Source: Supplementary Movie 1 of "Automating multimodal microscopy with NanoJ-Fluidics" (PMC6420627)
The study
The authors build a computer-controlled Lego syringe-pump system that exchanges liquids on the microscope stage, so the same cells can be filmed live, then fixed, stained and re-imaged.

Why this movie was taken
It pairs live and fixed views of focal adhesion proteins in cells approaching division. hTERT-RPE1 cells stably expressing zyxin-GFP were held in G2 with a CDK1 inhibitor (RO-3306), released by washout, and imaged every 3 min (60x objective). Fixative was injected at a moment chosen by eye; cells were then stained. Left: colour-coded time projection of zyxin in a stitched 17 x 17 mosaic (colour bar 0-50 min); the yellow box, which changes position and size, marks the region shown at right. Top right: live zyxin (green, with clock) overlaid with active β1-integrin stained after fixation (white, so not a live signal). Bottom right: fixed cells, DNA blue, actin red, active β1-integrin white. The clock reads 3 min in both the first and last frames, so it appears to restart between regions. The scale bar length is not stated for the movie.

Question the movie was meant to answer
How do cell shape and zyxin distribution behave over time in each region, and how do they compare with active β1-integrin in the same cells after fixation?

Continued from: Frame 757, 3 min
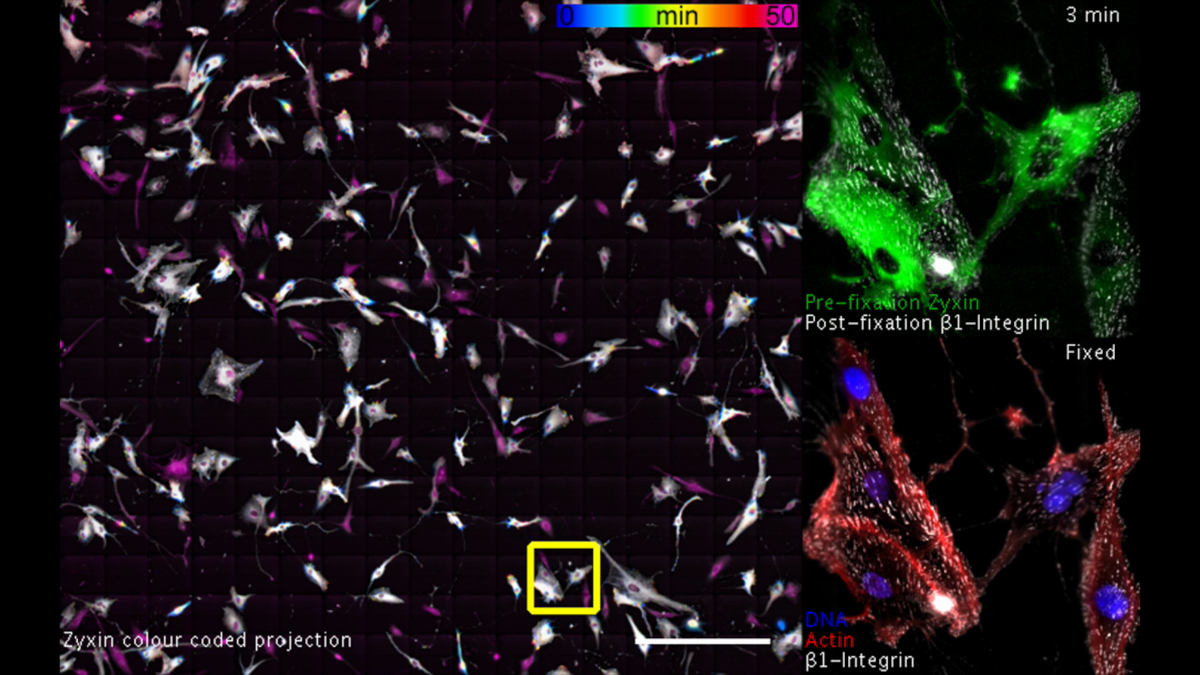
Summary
RPE1 cells hold the matrix through integrins linked to actin, with zyxin at tension-bearing adhesions. Released from the G2 block, they behaved unevenly. Most filmed cells stayed spread for about 45 min on their region's own clock, showing zyxin streaks and locally shifting edges or tails; the first group, to which the movie returns at the end, held no rounding cell. Four zyxin-bright cells withdrew extensions and rounded. Three lost a third to almost half of their outline within 3-6 min (12-18 min), then rounded more slowly: the first was a near-sphere by 30-33 min, the second oval by 36 and nearly spherical by 42, the third nearly spherical by 45. The fourth, wide at 6-9 and tapered at 21-24, was a spindle at 39 and an oval by 42-45. This fits mitotic entry, in which CDK1-cyclin B1 weakens adhesions by triggering loss of kindlin (shown in other cells, PMC9106588) and cortical tension rounds the cell. Nuclear shadows filled while bodies were still tapered, which envelope breakdown or thickening could explain. No chromosomes or cleavage were resolved, so mitosis is probable, and death is not excluded. Zyxin changed abruptly in many cells at once, at 45 min in three filmed regions and at 48 min in the other two. This reached spread cells too and could not be rescaling alone, so it probably marks fixation.

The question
Partly. Shape and zyxin over time are answered well where regions were filmed: spread cells largely kept their outlines, while rounding cells lost peripheral zyxin and became bright compact bodies (33-42 min), probably from concentrated cytoplasm. The comparison with active β1 is weaker because β1 is a single later time point. In spread cells it was broader than zyxin, often because neighbours expressed little zyxin-GFP (3 min contacting group; 39 min pair). In rounded cells, β1 stayed where zyxin streaks had been: clearly at the withdrawn ends of the second, third and fourth cells, and only as sparse spots in the first. Integrin outlasting zyxin at former adhesions is therefore supported, and agrees with retraction fibres in HeLa cells, whose adhesions hold activated integrin without zyxin (PMC9106588). Working tethers are unproven.

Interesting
First, rounded cells left different amounts of active β1 behind, and it lay mainly under withdrawn tips that had carried zyxin streaks, with little at the fourth cell's vacated sides. Loaded adhesions may be where integrin persists, or the trails may be shed membrane. Moderately sure of the pattern, unsure of the cause. Film labelled β1 and membrane with a DNA marker, then cut individual fibres and look for recoil.

Second, the large anchored cell had central β1-rich streaks with little zyxin, while its periphery had many zyxin streaks (3 min). These may be fibrillar adhesions bearing less tension. Moderately sure. Stain zyxin, tensin and active β1 in the same fixed cells, and measure traction.

Third, small bodies with zyxin and actin but no visible DNA stayed in place or were left behind. One formed when a compact cell moved off its tail by 18 min. Another, above the star-shaped cell (first and last group), has fine actin threads to processes on both sides, so it may be a caught fragment or a swelling still joined to a cell. Fairly sure of the tail case, less of the other. Membrane labelling and photobleaching would test whether they still connect to a cell.

